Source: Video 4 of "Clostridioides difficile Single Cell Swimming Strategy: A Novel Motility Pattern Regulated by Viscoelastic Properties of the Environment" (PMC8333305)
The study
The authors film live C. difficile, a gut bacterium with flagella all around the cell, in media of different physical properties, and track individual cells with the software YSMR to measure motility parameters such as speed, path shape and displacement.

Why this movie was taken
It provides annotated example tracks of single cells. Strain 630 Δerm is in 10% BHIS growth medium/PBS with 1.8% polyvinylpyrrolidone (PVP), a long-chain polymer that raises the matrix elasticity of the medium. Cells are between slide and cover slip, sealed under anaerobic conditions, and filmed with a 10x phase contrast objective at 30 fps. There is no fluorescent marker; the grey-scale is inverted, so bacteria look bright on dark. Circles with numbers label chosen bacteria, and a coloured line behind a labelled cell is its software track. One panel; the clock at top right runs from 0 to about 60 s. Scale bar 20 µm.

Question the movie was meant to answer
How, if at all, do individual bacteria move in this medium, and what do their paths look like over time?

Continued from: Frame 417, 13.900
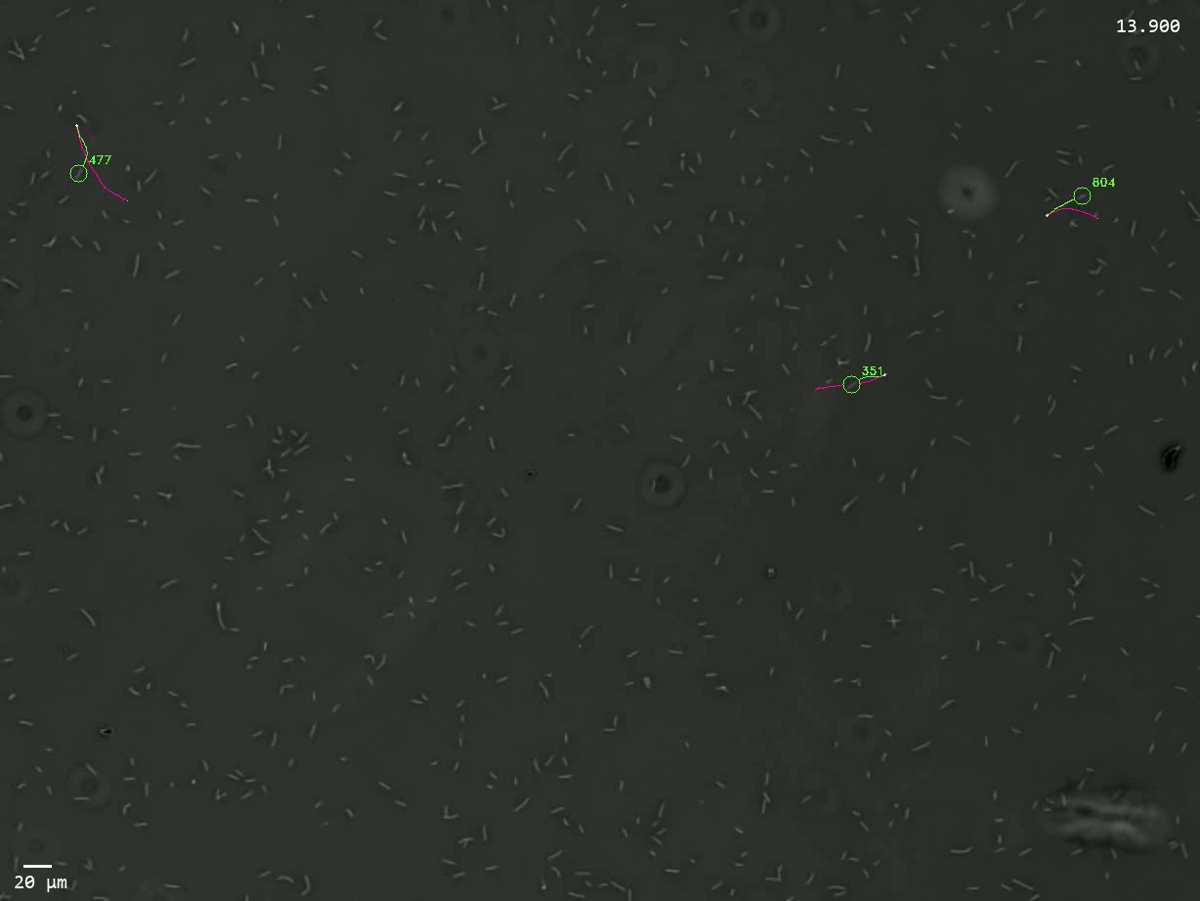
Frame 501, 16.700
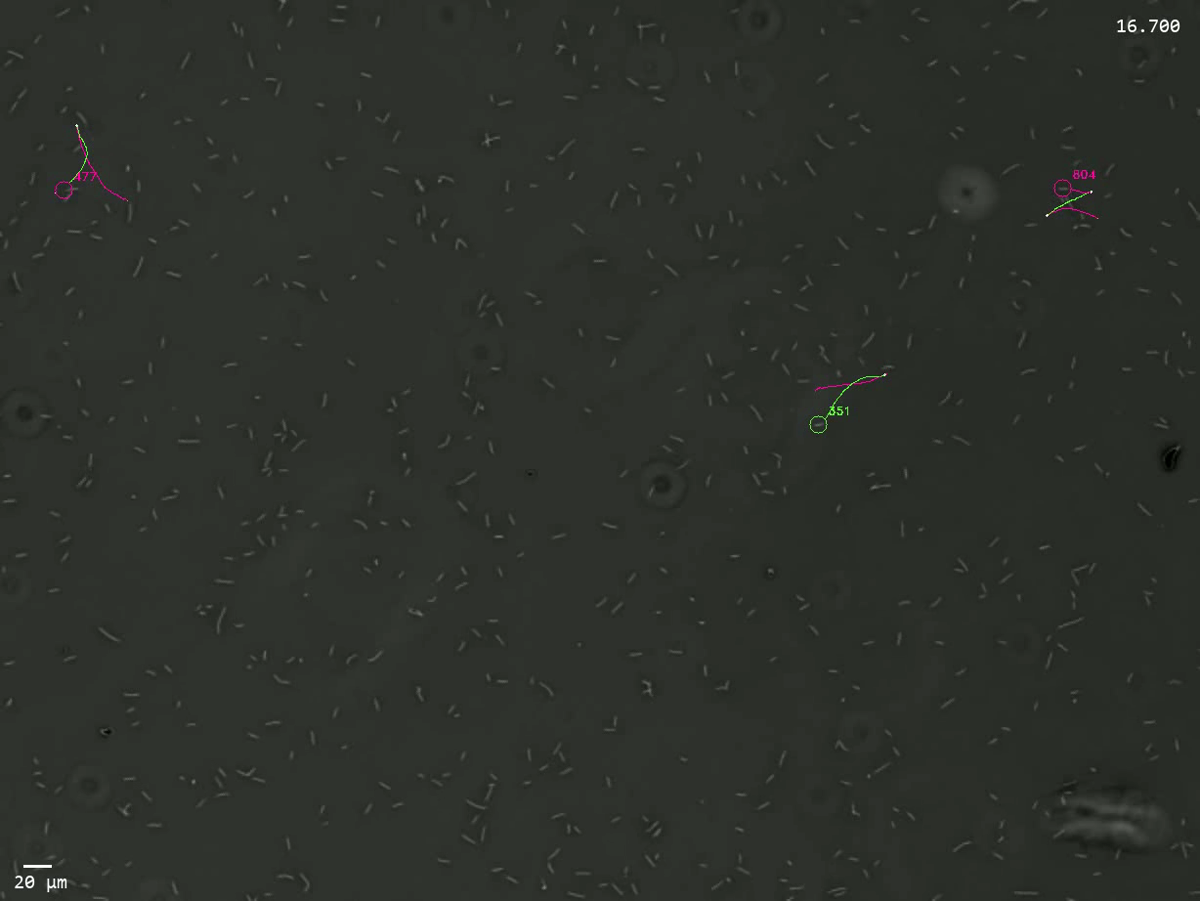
Cells 804 and 477 change direction a second time, so switching recurs within single cells. Cell 804 slows and turns back near 14.8 s, after about 3 s of backward swimming. Its rod swings by some 20° as it switches, and it leaves at an angle to its last path, speeding up from roughly 8 to 13 µm/s, probably as a flagellar bundle re-forms. Cell 477 runs on at about 12 µm/s until about 15.6 s, then backs up with the opposite pole leading. It covers some 6 µm before its annotation ends at 16.2 s, and the rod then swims on out of the stationary circle, so its thrust has returned.

Cell 351 does not switch, running for over 4 s and slowing only at the end. Its return retraced the old line at first, then curved well away from it. Its bend opposes 477's, then relaxes, so steering drifts even within a run.

The staggered second switches favour each cell timing its own reversals over a shared signal. Small angular errors at each switch would let back-and-forth swimming explore new ground.

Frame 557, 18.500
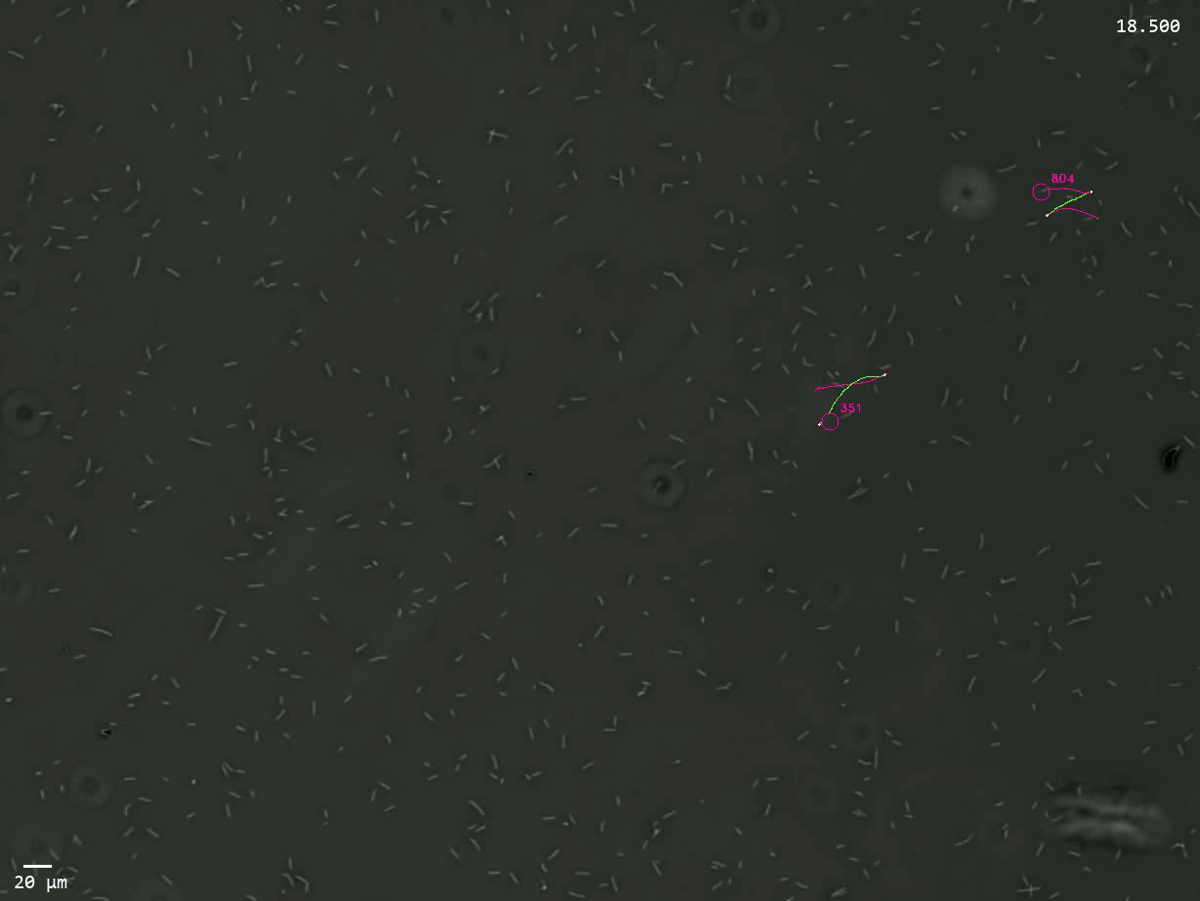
Cell 351 now switches a second time, just after 16.7 s, so all four reversing cells have turned back at least twice and repeated reversal looks like a common mode here. It backs out about 8 µm by 17.6 s, at an angle to the path it came in on, because its body swings by some 25° before the opposite pole takes the lead, probably as the flagellar bundle re-forms. Cell 804 keeps its third leg going at about 12 µm/s until about 17.9 s. Its three legs, over 100 µm of swimming, form a zigzag ending only some 45 µm from its start. Imperfect retracing therefore shifts the cell sideways, although most of its thrust is cancelled by going back and forth.

The markers of 351 and 804 then stand still because their annotation ends, but the cells differ. Cell 351's rod swims on out of its circle, whereas 804's rod itself slows from about 17.9 s and barely moves until 18.4 s, so its thrust has probably dropped again.

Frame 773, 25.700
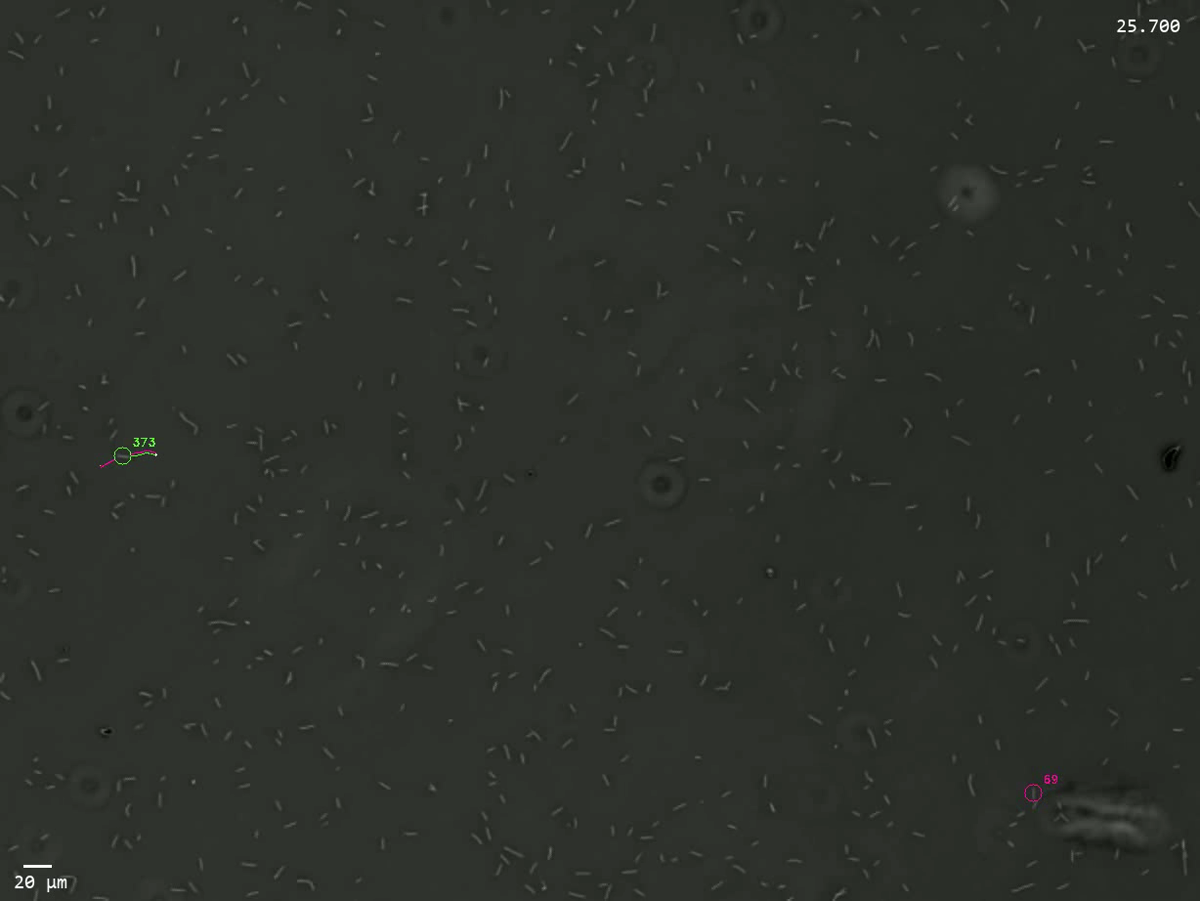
Cell 373 reverses once and backs out along almost the same line, so a fifth tracked cell now swims back and forth. By 22.1 s it is under way, having swum about 17 µm in the preceding 1.2 s at roughly 14 µm/s. It nearly stops at about 23.6 s, at the end of a 40 µm, nearly straight path, then swims the opposite way at about 11–12 µm/s until 25.7 s. The rod does not turn around and its axis tilts by less than 10°, so the opposite pole now leads and thrust has switched direction, by motor reversal or by a bundle re-forming at the other pole. Because the body swings so little, the return stays closer to the outward track than those of 804 and 351, and little ground is gained.

Unlabelled rods keep changing position, so swimming has not run down. Cell 69 is newly marked, without a visible path to judge.

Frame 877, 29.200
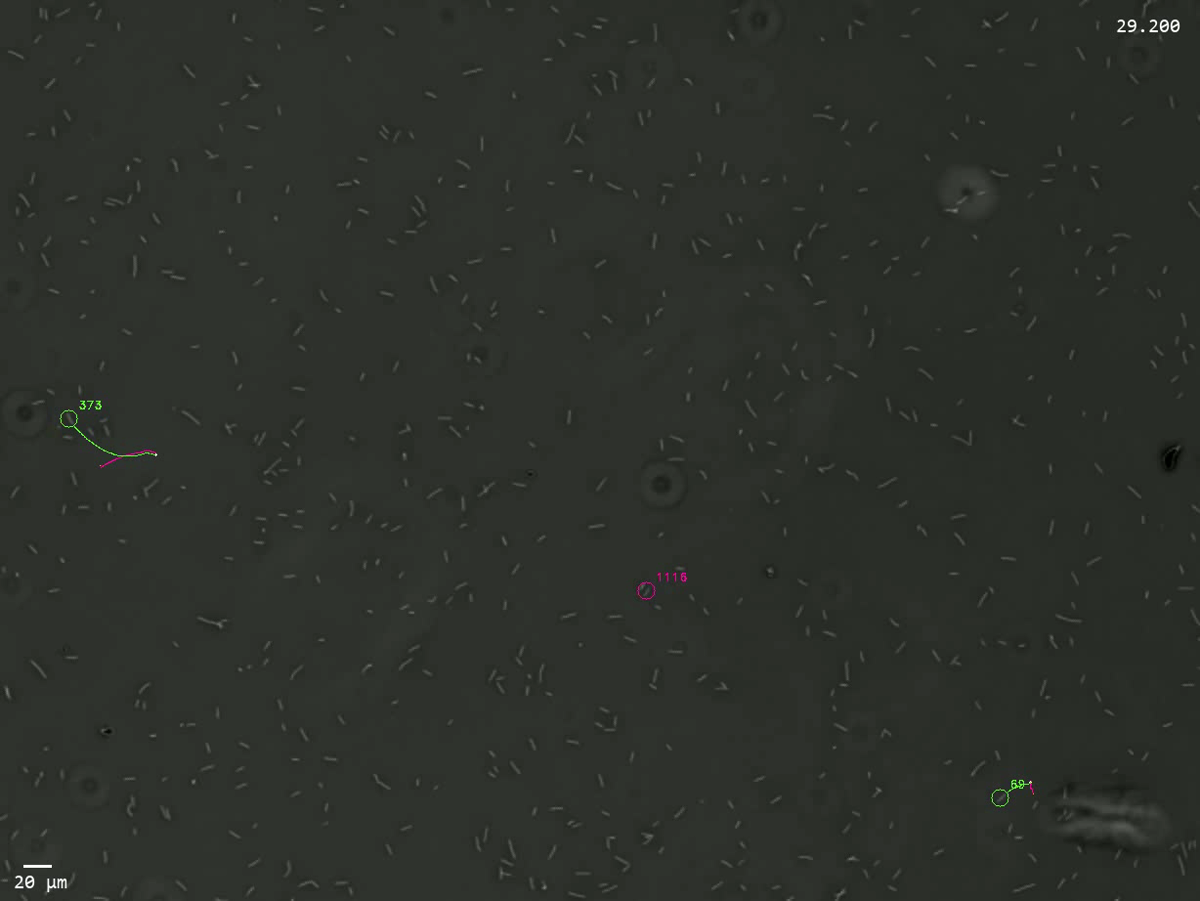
Cell 373 completes its return and keeps going, swimming about 50 µm without a pause at roughly 14 µm/s, so its flagella sustain thrust well beyond the switch. Soon after 25.7 s it leaves its outward line and curves away, ending some 40 µm from where its track began, so the later part of this backward run gains new ground. Its bend has the same sense as the slight bend on the way out, as with 477, which would fit a bundle re-forming at the other pole without a change in motor rotation, though the outward bend is weak evidence.

Cell 69 changes course more sharply, yet this too is a reversal. It advances only about 9 µm until roughly 26.9 s, slowing from about 7 µm/s while its rod swings through some 75°. It then leaves at about 10–12 µm/s along this new axis, with the pole that had led now trailing. Probably its bundle weakened and the body rotated before thrust returned from the other end. A near retrace and a sideways exit can thus come from the same act, depending on how far the body swings first. Newly marked cell 1116 has moved only about 5 µm so far.

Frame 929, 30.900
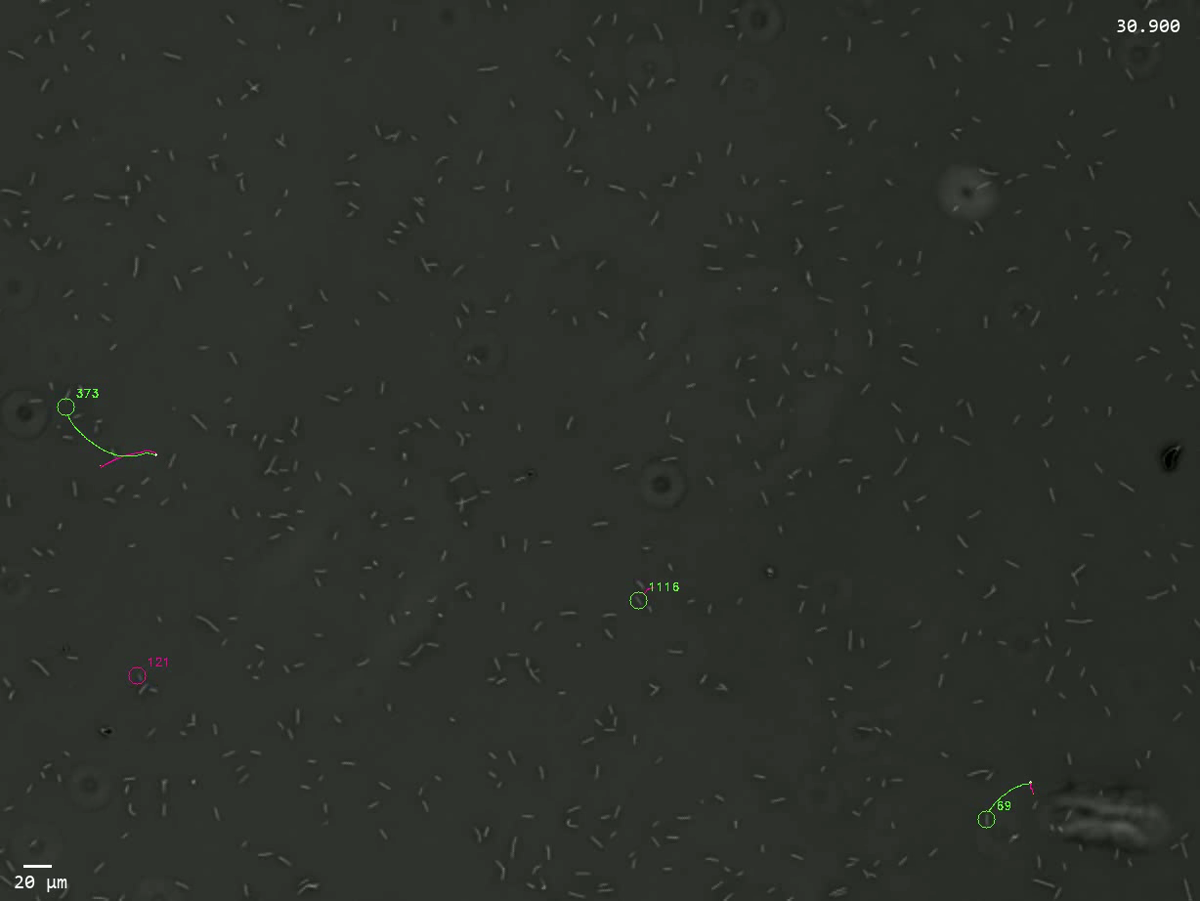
Cell 1116 swims, stops and backs out, becoming another tracked cell to reverse. It first covers about 10 µm, starting at roughly 12–14 µm/s, while its rod swings steadily along a tight arc. It slows from about 30.1 s, barely advances until 30.6 s while the rod goes on tilting, then moves about 3 µm roughly opposite to its last heading, trailing pole first. Thrust has reversed along an axis that had already turned, much as in cell 69's first switch: in both, the body swings while thrust weakens and the cell backs out along the new line. The retreat is still too short to show how closely it retraces.

Cell 69 keeps running after that sharp turn, covering about 18 µm at roughly 11 µm/s along a smooth arc with the same handedness as 1116's outward path. Shared wall guidance could explain this, but two arcs are weak evidence.

Cell 373 advances about 8 µm before its marker freezes near 30 s because its annotation ends; the rod swims on out of the circle. Cell 121 has just been labelled.

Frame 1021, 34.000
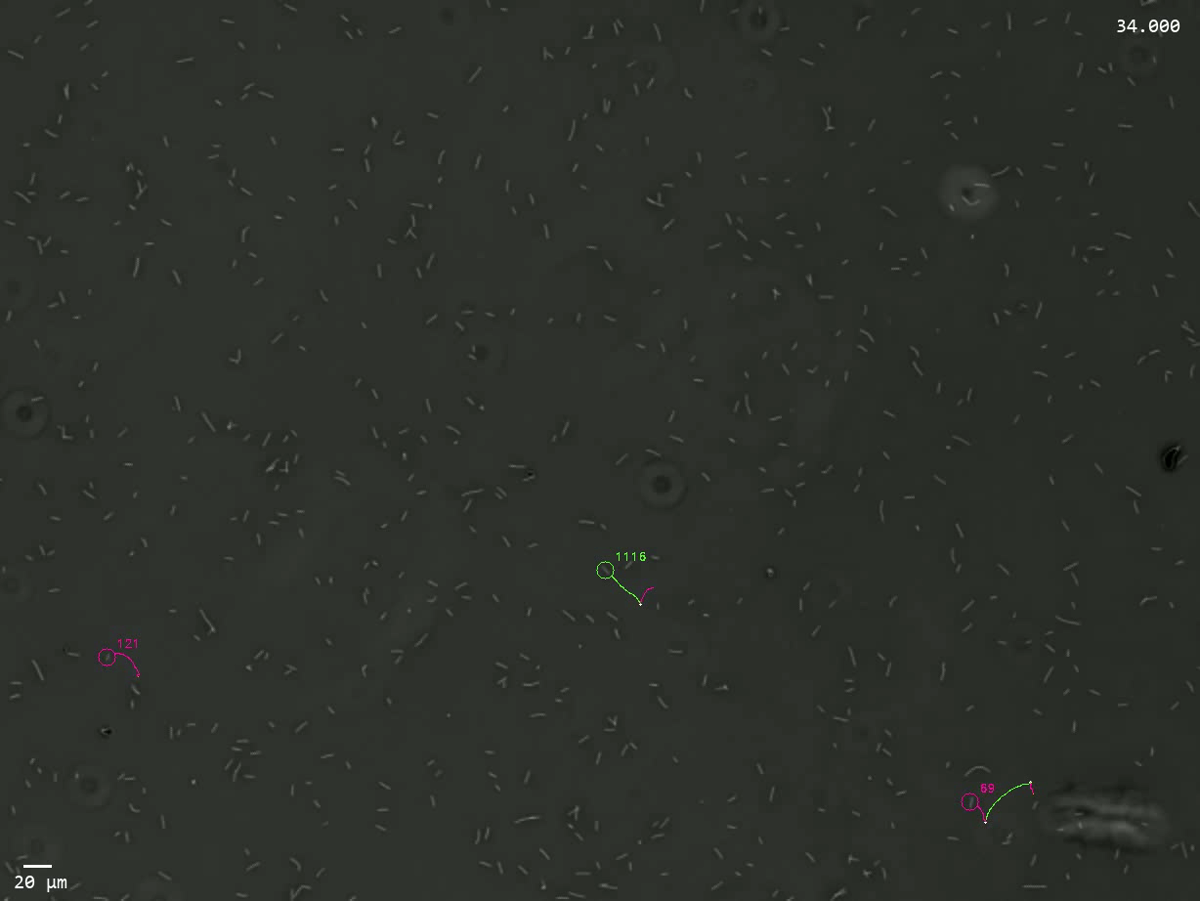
Cell 1116 turns its switch into real displacement. It swims about 35 µm away from the switch point instead of retracing, so its two legs form a sharp V, as expected because its body had already turned before thrust reversed. Between about 32.3 and 33.0 s it slows from roughly 12 to 5 µm/s, then recovers to about 11 µm/s in nearly the same direction. Its bundle may have loosened briefly and re-formed at the same pole, but another rod lies just ahead and touches it from about 32.9 s, so the encounter could also have slowed it.

Cell 69 switches again near 31.4 s, after slowing. It backs out some 18 µm at about 10 µm/s, fading to about 5 µm/s. Both its legs curve in the same sense, diverging like cell 477's; under wall guidance, that favours a bundle changing poles over motor reversal.

Cell 121 swims about 30 µm at roughly 10 µm/s along an arc of that same handedness, without reversing. Swimming still shows no general run-down after half a minute.

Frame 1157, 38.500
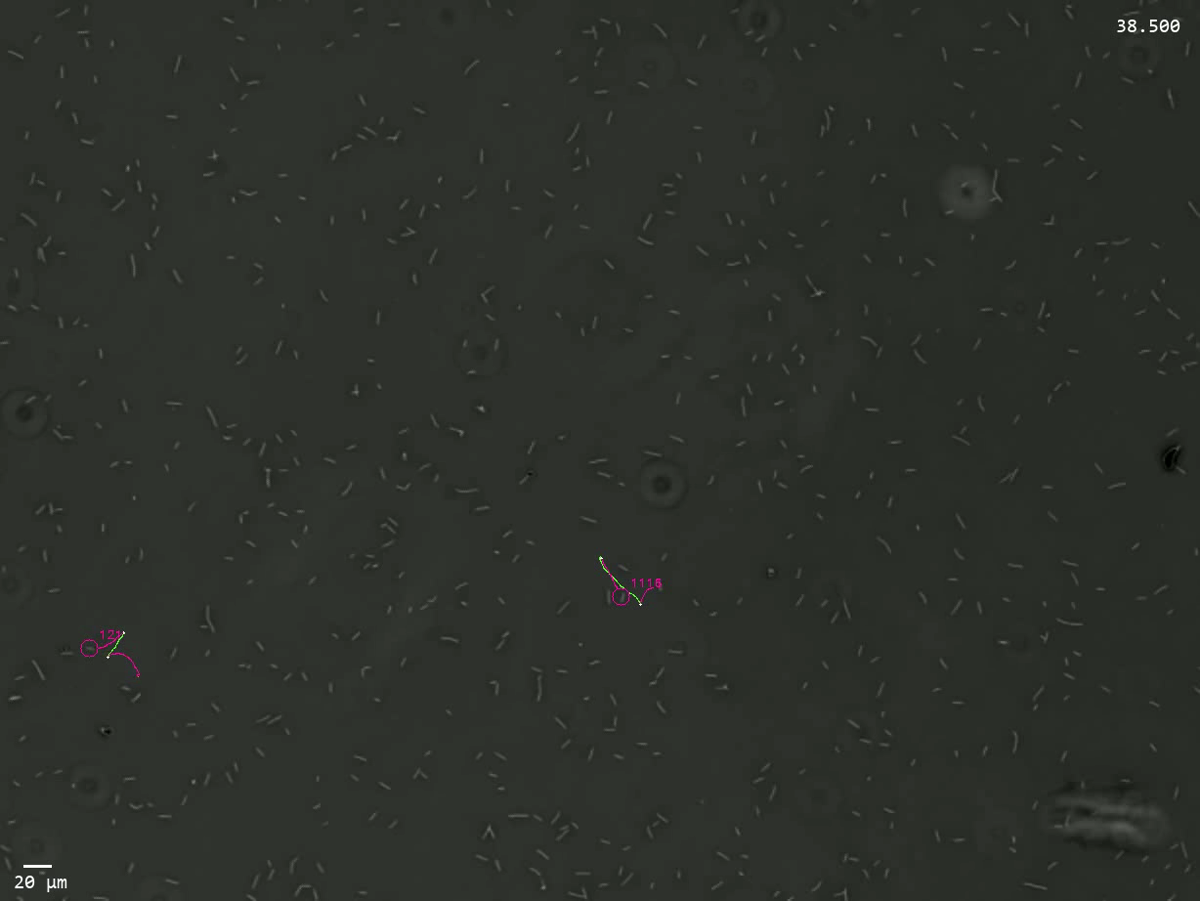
All three tracked cells reverse, so a gain made by one leg can be undone by the next. Cell 1116 slows to a near stop around 35 s, then backs out some 30 µm at about 8–12 µm/s without a U-turn, its opposite pole leading. It nearly retraces its last leg, cancelling most of the displacement that leg had won. Its body axis turns by only some 15–20° while thrust switches, less than at its first reversal.

Cell 121 switches twice: around 34 s it backs off about 20 µm at an angle to its arc, then near 36 s turns back and travels some 27 µm at about 10–12 µm/s. That last leg bends opposite to its first arc, so turning handedness is not fixed for a cell. Distance from the glass, motor rotation or bundle position could each have changed.

Cell 69 reverses again near 34 s and swims about 15 µm beside its previous leg. Its marker stops at 35.7 s because the annotation ends, while the rod itself swims on out of the circle, so it was still running.

